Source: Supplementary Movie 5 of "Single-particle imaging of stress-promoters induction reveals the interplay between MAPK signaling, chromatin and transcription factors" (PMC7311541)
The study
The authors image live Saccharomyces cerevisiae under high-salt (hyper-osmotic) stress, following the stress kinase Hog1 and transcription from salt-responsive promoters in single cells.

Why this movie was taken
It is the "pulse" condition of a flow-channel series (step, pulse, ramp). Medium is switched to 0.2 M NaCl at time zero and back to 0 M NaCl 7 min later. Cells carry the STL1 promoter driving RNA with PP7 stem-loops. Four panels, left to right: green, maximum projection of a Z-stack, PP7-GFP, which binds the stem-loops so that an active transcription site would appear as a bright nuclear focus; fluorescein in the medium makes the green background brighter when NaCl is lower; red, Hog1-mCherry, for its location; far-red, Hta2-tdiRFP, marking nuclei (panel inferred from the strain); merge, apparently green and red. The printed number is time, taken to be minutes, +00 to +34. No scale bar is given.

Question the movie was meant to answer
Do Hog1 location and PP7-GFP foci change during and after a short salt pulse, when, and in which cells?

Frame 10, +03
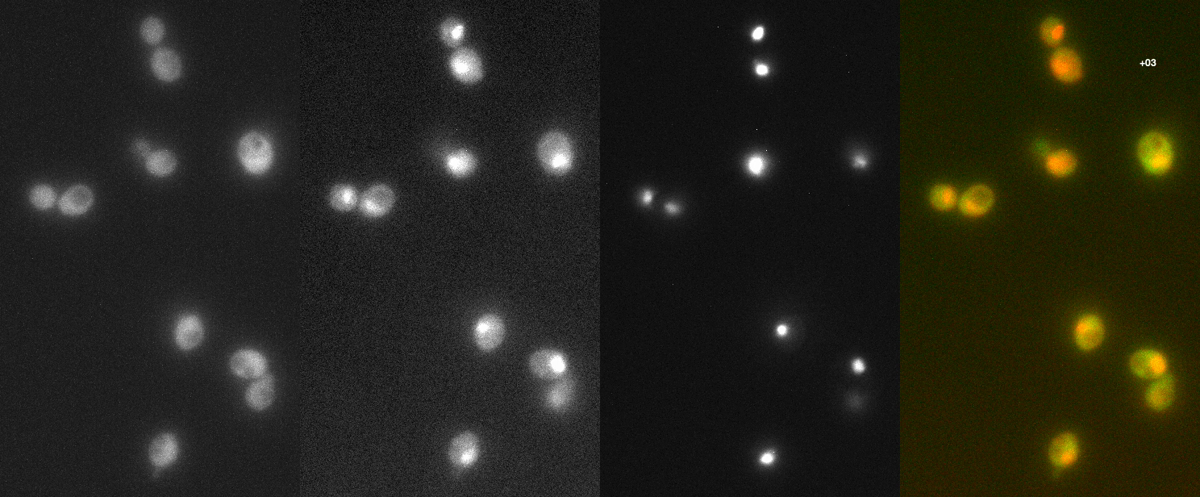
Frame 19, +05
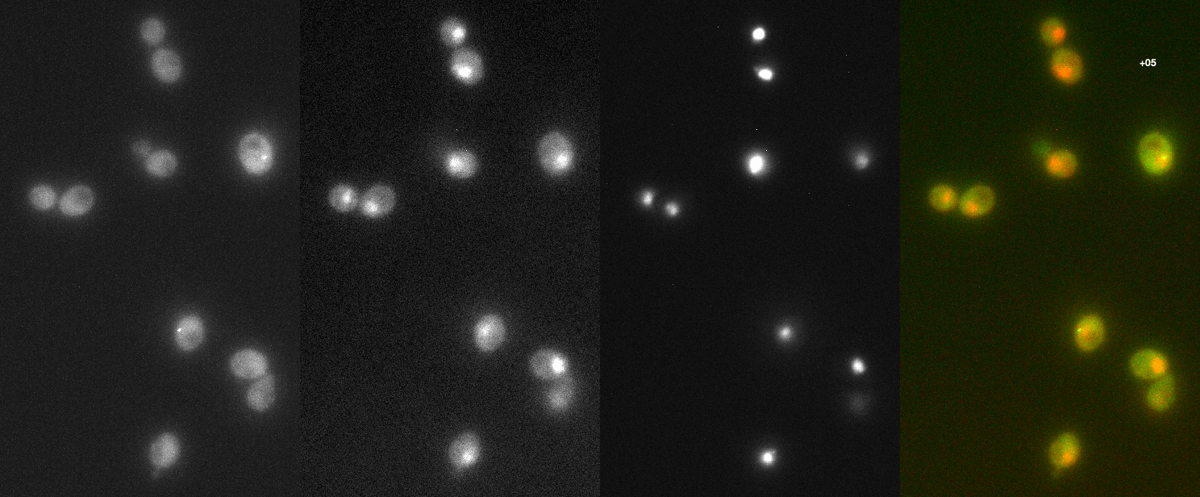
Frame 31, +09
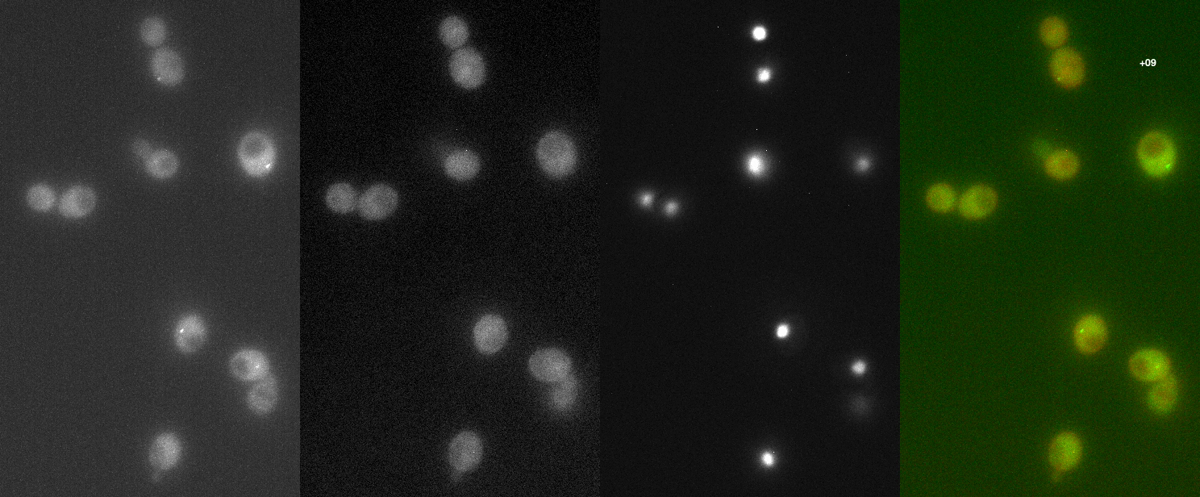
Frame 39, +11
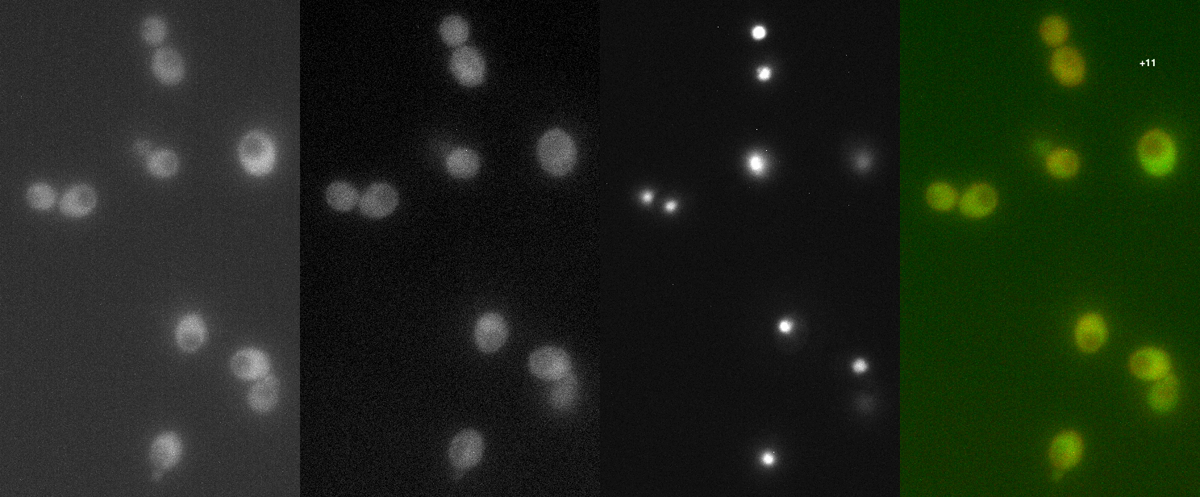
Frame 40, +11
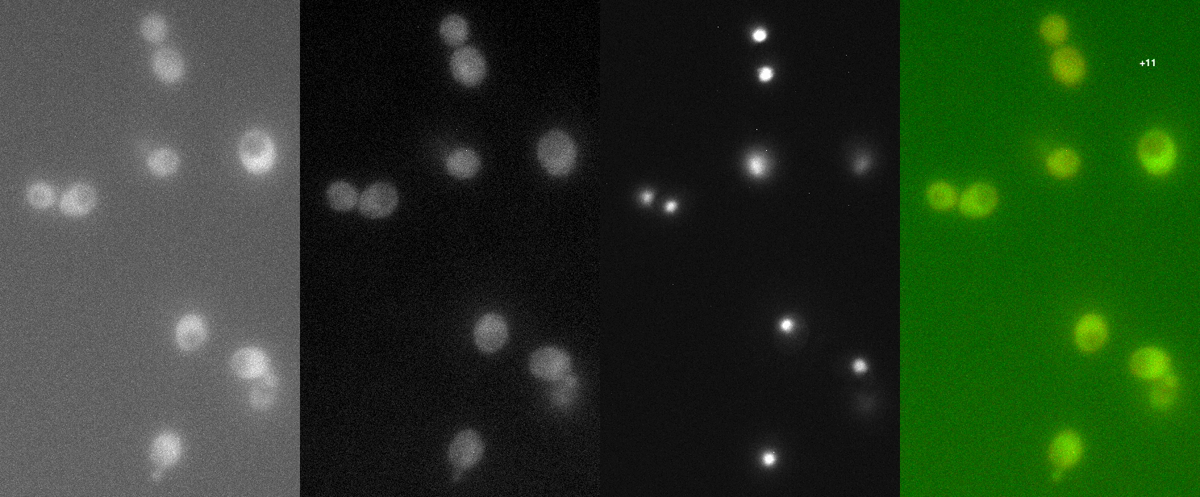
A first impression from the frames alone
The order of Hog1 exit after washout may predict the order in which STL1 foci end. Seen in frames: Hog1 exit after washout is not fully uniform. At frame 27 (+07) the budded cell and the smaller left cell are already nearly even in Hog1-mCherry. The upper cell of the lower pair still has a strong nuclear peak, and the largest, isolated and lower top-pair cells keep weaker ones. By frame 31 all are dispersed. By the notes, the budded and smaller left cells lose their foci first (about +08). The lower top-pair and isolated cells follow in +09, and the largest cell and the lower-pair responder last (about +10). Inference: each cell's export or inactivation time may set when STL1 stops, even though Hog1 strength did not predict when it started. Start would then be limited by the promoter and stop by the kinase. Caveats: six cells, coarse Hog1 sampling, and cells with the strongest initial peak would look last to disperse even at equal export rates.

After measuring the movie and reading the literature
Kinase exit order: no proven predictor of shut-off
After salt is washed away, the stress kinase Hog1 leaves the nucleus and the six active STL1 genes in this movie switch off within about three to four minutes, but the apparent match between which cell loses Hog1 first and which gene stops first rests on six cells, weakens once Hog1 peaks are equalised, and is absent from my reading of 45 cells in the authors' own plot.

The test that could decide this (Hog1 sampled every 10 s, with decay fits in many pulse cells) cannot be run here. The tests that could be run do not support the idea that each cell's Hog1 exit sets when its STL1 gene stops.

The sequence is real. After washout Hog1 leaves the nucleus in all six responders, and six of six PP7 foci end at frames 27-36. But Hog1 was imaged once per three green frames, so two pictures cover the exit. In the first, budded and small left cells are low and the lower-pair upper cell is highest, much as the reader said; in the next, that cell is already at its floor while three others are not. The budded cell's focus, supposedly among the first to end, is seen again at frame 34, though the paper's own rule would discard a single-frame return.

In favour of the finding, raw Hog1 ratio ranks with first focus loss in 13 of 15 cell pairs (rho 0.89, p 0.03). Scaled to each cell's peak this becomes 11 of 15 (p at least 0.24); counting the return, 9 or 10 of 15. Dropping any one cell leaves p at 0.08-0.13. All trends stay positive, so six cells do not exclude a weak effect. Nor are they specific: left-right position ranks first focus loss just as well (rho 0.94) and ranks Hog1 half-exit too (rho 0.77, nine cells), although fresh medium reaches all strips of the field together. I had first judged that there was no spatial trend; that was wrong, and its cause is unknown, possibly chance. Six step-movie cells show no significant relation.

The authors already plotted this question. Fig. 6f has Hog1 adaptation time against PP7 end time, and a reviewer said the pulse points allow no conclusion on correlation; the authors answered with an enlarged plot. Reading 45 pulse points from it, I find mean ends of 7.93, 7.86 and 7.83 min for early, middle and late Hog1 exit (rho -0.04), and late-exit cells end later in 31 pairs and earlier in 35. Including the two outliers (47 cells) gives rho -0.08. This is a hand reading of stacked symbols in 0.85-min bins, and could miss a shallow or sub-minute effect.

Best reading: a shared, fast Hog1 exit is followed by variable shut-off. What makes shut-off vary (polymerases still on the gene, bursts, detection) was not tested. The authors' message that STL1 stops soon after Hog1 activity ends agrees with these six cells; cell-by-cell prediction is not shown.

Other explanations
1. Hog1 exit time sets each cell's STL1 end (the finding). For: raw rho 0.89, 13 of 15 pairs. Against: loses significance when scaled, when the frame-34 return counts, or when any one cell is dropped; flat in my reading of 45 pulse points; absent in 6 step cells and, in the text, in step cells generally. About 10% as a weak effect.
2. Peak-height bias: cells with higher nuclear Hog1 look last to empty. For: peak alone gives rho 0.71-0.89 with first loss. Against: the scaled order is still positive (11 of 15 pairs). Probably contributes to the raw ordering; compatible with the best explanation.
3. Focus brightness or start time. Brightness vs end rho 0.09 and -0.14, p at least 0.80; start vs end rho -0.26 to 0.44, p at least 0.43. No support in six cells.
4. Position in the field (found in the last check, and against my first impression that there was no spatial trend). Half-exit vs left-right position rho 0.77, p 0.02 (9 cells; the out-of-focus tenth could not be fitted); focus first loss vs position rho 0.94, p 0.017, last sighting 0.83, p 0.058 (6 cells); no top-bottom trend. Including the tenth cell in the frame-25 measure: rho 0.49, p 0.15. Not medium arrival: the green background reaches half at frame 23.19-23.22 in all four vertical strips. Chance after many tests, or shared state of neighbours and pairs, is most likely. It shows that an unrelated variable ranks focus loss as well as Hog1 does.
5. Imaging loss (Z, threshold): errors of 1-3 frames, 7 for the budded cell. A true second burst there cannot be separated from it.

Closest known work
PMC7311541 (the source, opened): same strain, same pulse, same two quantities per cell in Fig. 6f and the review plot. Left over: a within-pulse rank test, which I made by reading the plot and which shows no ordering; it is a null re-reading, not a new finding. PMC2831999 (opened, passages): model of Hog1 response to pulses, with shuttling and dephosphorylation; no transcription-site end times in the passages read. PMC3835318 and PMC5047750 (search openings only): Hog1 entry timing; Msn2/Msn4 promoter kinetics. Eight searches returned no other paper, in the titles and openings shown, comparing Hog1 exit with focus end cell by cell.

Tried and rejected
Three Hog1 measures and two end definitions; three focus thresholds, the lowest of which gives false early starts. Leave-one-out, pair counts, brightness, outlier inclusion and stack-count error. Spatial gradient in Hog1 exit found; medium arrival ruled out as its cause. Non-responders (3 fitted) exit at mean frame 25.3, responders (6) at 26.1: slightly later in responders, untested and too few. Focus-noise control: 4 cells without foci. Positive control: same score finds visible foci in this and the step movie. Drift mostly within about 2 px, followed by tracking nuclei. Frame-40 flash falls after all foci end. Ramp peak detections included non-cells and were not used.

